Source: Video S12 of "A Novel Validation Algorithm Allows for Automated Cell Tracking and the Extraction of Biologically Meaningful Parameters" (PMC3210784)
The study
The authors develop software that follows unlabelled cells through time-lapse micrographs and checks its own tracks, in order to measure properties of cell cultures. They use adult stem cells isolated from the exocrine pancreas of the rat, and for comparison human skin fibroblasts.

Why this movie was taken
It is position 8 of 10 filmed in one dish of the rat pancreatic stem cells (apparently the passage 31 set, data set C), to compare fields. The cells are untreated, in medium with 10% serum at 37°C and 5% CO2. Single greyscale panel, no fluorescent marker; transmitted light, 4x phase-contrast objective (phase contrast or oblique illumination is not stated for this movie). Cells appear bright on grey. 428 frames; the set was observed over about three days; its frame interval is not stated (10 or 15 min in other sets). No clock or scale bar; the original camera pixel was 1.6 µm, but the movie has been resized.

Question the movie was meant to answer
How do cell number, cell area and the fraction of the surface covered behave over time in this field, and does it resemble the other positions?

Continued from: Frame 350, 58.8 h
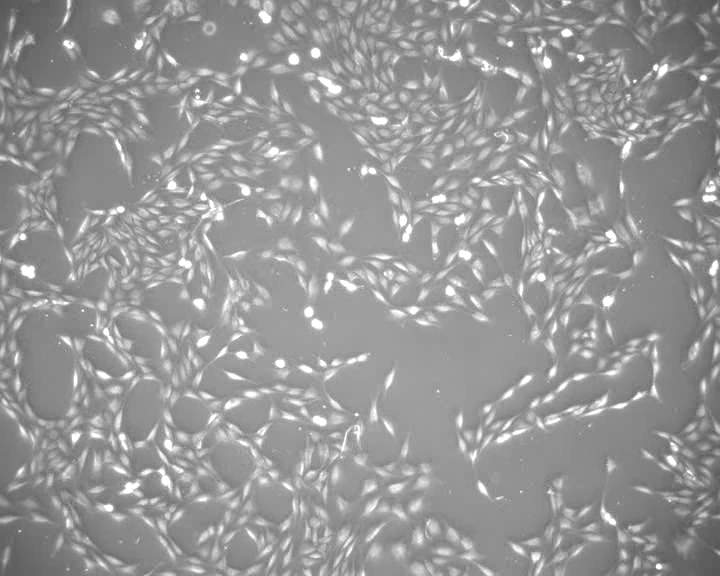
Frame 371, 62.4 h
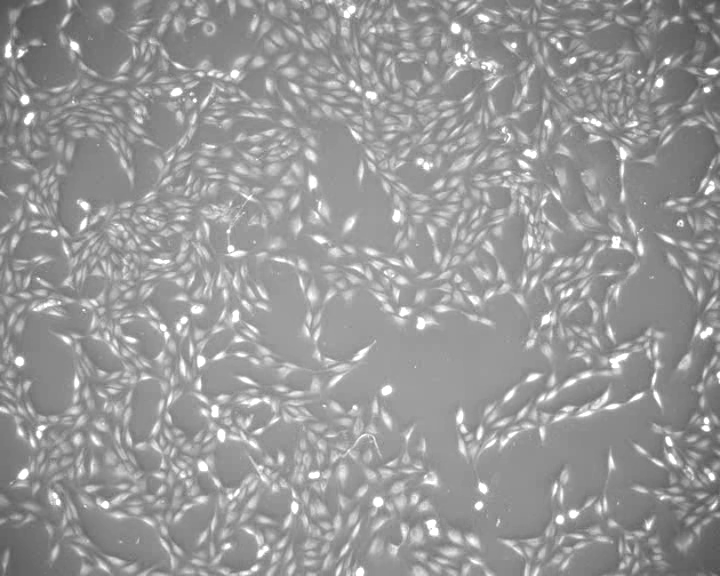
The culture is now filling in from the gap's edges as well as its clusters, because daughters born at strand ends can bridge to neighbouring strands. The two rounded cells at the strand tip entering the bare gap were mitotic as suspected: spread spindles replaced them by about 60 h, and the strand then lengthened until it met the one below by about 60.7–61.2 h, cutting off a pocket of bare surface. Elongation and crawling toward contact probably closed that distance.

Division remains brisk inside crowded regions. In the upper-central sheet, neighbours round at 60.0 h were small, bright, probable daughters by 60.7 h and flat by 61.2 h. Right of mid-field, a chain filled with rounded cells around 61.2–61.7 h and now holds packed small cells, so contact has not visibly halted the cycle.

At the free tail of the lower-right loop, the elongated end cell has only just rounded, probably for mitosis; the sphere beside it drifted in from elsewhere within the last half hour and is not its sister. Number perhaps rises by nearly a fifth; the upper sheets approach confluence, but the main gap stays open.

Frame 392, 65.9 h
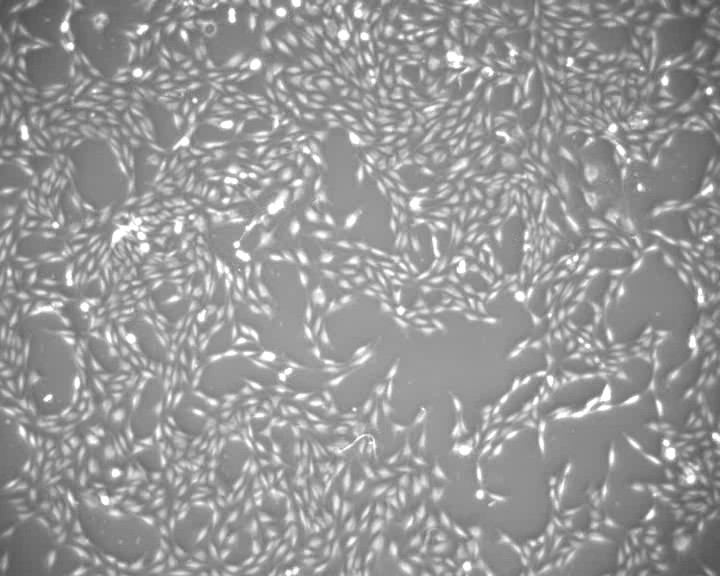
The culture is still dividing at high density, and number probably rises 10–15%. In the lower-central sheet, many neighbours are round at 63.1–63.4 h and about half as many by 64.1 h, when packed, spread cells fill much of the area. In the upper-left sheet, broad flat cells beside a bare pocket become unusually large spheres at 64.1 h, then smaller bright bodies by 64.7 h that are mostly flattened by 65.9 h. Their size suggests that flat cells carry more volume into mitosis.

The rounded cell on the gap's lower-left border has given rise to spindles that project into the gap since 63.1 h and now nearly reach the neighbouring strand, narrowing it. The rounded cell at the loop's tail was double by 62.7 h and two joined, elongated daughters by 63.1 h.

All cells turn brighter in a single step at 64.4 h with no jump in number, so that change is focus or illumination, not crowding. On the packed left patch, adjacent cells brighten and round from about 65.4 h and merge into a ragged bright clump by 65.9 h, probably a group entering mitosis together.

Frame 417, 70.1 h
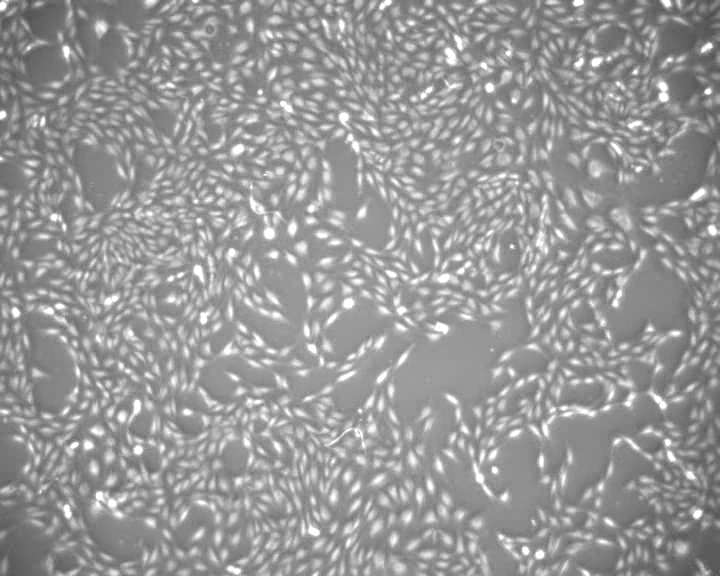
The culture now grows by spreading and packing together: number probably rises by about 12%, while the covered surface goes from roughly 80% to 87%, so the average area per cell shrinks slightly. The bright clump on the left patch was indeed a group of dividing cells: by 66.3–66.4 h it resolves into rows of about ten small, bright cells, probable daughters of neighbours that divided almost together. The patch then loosens only slightly, probably because its neighbours limit respreading.

Mitosis persists despite contact. Near the upper edge, a row of rounded cells at 68.8 h gives smaller bodies at 69.5 h and spread spindles by 70.1 h. Several lower-left cells are round at 68.8 h, and others follow. Contact therefore has not arrested the cycle here.

Neighbours align in streams and curve around small pockets, as crowded spindle cells do elsewhere through mutual steering. The spindles projecting from the lower-left border have lengthened into a strand along the main gap, narrowing it and nearly sealing off a side pocket. Several rounded pockets still persist.

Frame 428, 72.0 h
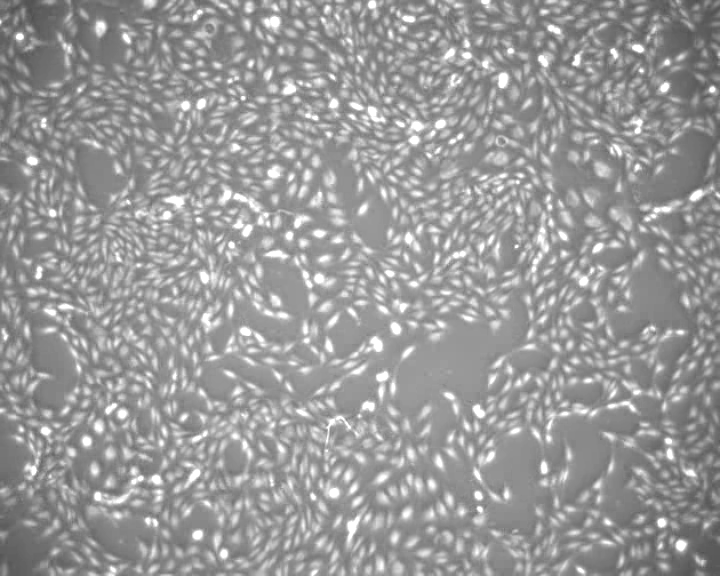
The culture is still proliferating as it nears confluence, and mitosis passes quickly through crowded cells. At the head of the narrow central pocket, one cell is round at 70.1 h and three by 70.8 h. They give clumped smaller bodies by 71.2 h and narrow, respreading daughters by 71.7 h. To their left, four cells round at 71.2 h are mostly smaller and flatter by 72.0 h. Along the strand bordering the main gap, several spindles have only just rounded, so entry continues at free edges too.

The pocket's upper arm narrows as dim, flat cells extend into it, probably by spreading and crawling. The main gap barely changes.

The field now holds about 1,900 cells, a little over four doublings since the start, and they cover nearly 90% of the surface. That implies a net doubling time near 17 h, longer than the 10 to 12 h cycles of the fastest lineages, which fits a slow start, slower lineages of about 16 h, some loss and slowing as the surface fills. Each cell now covers roughly a tenth less surface than at mid-movie because daughters mostly stay local and shrink as they pack.

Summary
These adherent, spindle-shaped cells fill a surface through repeated division, local crawling and contact. At 0 h, roughly 90 mostly separate cells occupied about 5% of it. Growth began slowly: the first clear divisions came at 4–5 h, and number had about doubled by 23 h. Each dividing cell rounded, became a doublet, then respread as two daughters, often within one to two hours, probably by releasing and rebuilding adhesions. At least one cell rounded and re-elongated without visibly splitting.

From about 22 h, overlapping bursts of mitosis accelerated growth. Daughters mostly settled nearby, so clusters became chains by 43 h and a network around bare pockets by 59 h. Daughters at strand ends extended some strands and bridged gaps at 60–62 h. After about 60 h, cells both covered more surface and packed more tightly. At 72 h, about 1,900 cells left several gaps open and were still dividing. Some cells were probably lost, but loss stayed well below division. Hours assume the frame labels are correct.

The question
The movie answers this well in relative terms. Number rises about 20-fold: roughly 90 cells at 0 h, 240 at 28.2 h, 550 at 42.8 h, 1,200 at 58.8 h and 1,900 at 72.0 h. Doubling averages about 17 h, but is uneven: about 20 h until 28 h, 12–14 h from then to 59 h, and about 20 h afterwards, though crowding hides some cells from the last counts. Coverage rises from about 6% to 14%, 31%, 64% and 89% in those frames, slowing but not reaching a plateau. Covered area per cell stays nearly constant until about 56 h, then falls by 10–15% with crowding; an initial increase is not supported. Counts carry perhaps 10% error, the 0 h coverage includes halos, and absolute areas need the scale.

The field resembles the others. Positions 1, 5, 7 and 9, measured the same way, go from about 80–100 to 1,500–1,900 detected cells, with doubling near 17 h, 74–87% final coverage and a similar late fall in area per cell. This field ends with the highest coverage; position 5 starts and ends sparsest.

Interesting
1. Related cells often divided nearly together, yet cycles differed between lineages. Pairs followed from birth took about 10–12 h (around 9 to 20 h, and 35 to 45 h), whereas one pair of sisters took about 16 h and still rounded together at 29.8 h; another pair differed by over an hour. Inherited cycle timing could explain this, as in other lineages [PMC7018508]; shared local conditions could too. Confidence is moderate, as few families were followed. Test by lineage tracking with a FUCCI reporter, comparing sisters with unrelated neighbours.

2. Mitosis continued in crowded sheets at 63–72 h, yet in all five fields doubling lengthened from 13–15 h at mid-movie to roughly 18–25 h in the last ten hours. I am confident of the first and moderately confident of the slowing, because overlapping cells may be missed. Contact inhibition may be starting, nutrients may be falling, or high passage may have weakened it. Test by filming past confluence, with medium changes, EdU labelling and YAP localization, at low and high passage.

3. Cells built smooth-edged loops around bare pockets that persisted for hours, instead of dispersing evenly. Cell–cell adhesion, tension along the edge or contact guidance could hold them there; local surface differences are an alternative. The pattern is clear, the cause speculative. Test with cadherin blockade, myosin inhibition, laser cuts of pocket edges and replating on uniform coatings.

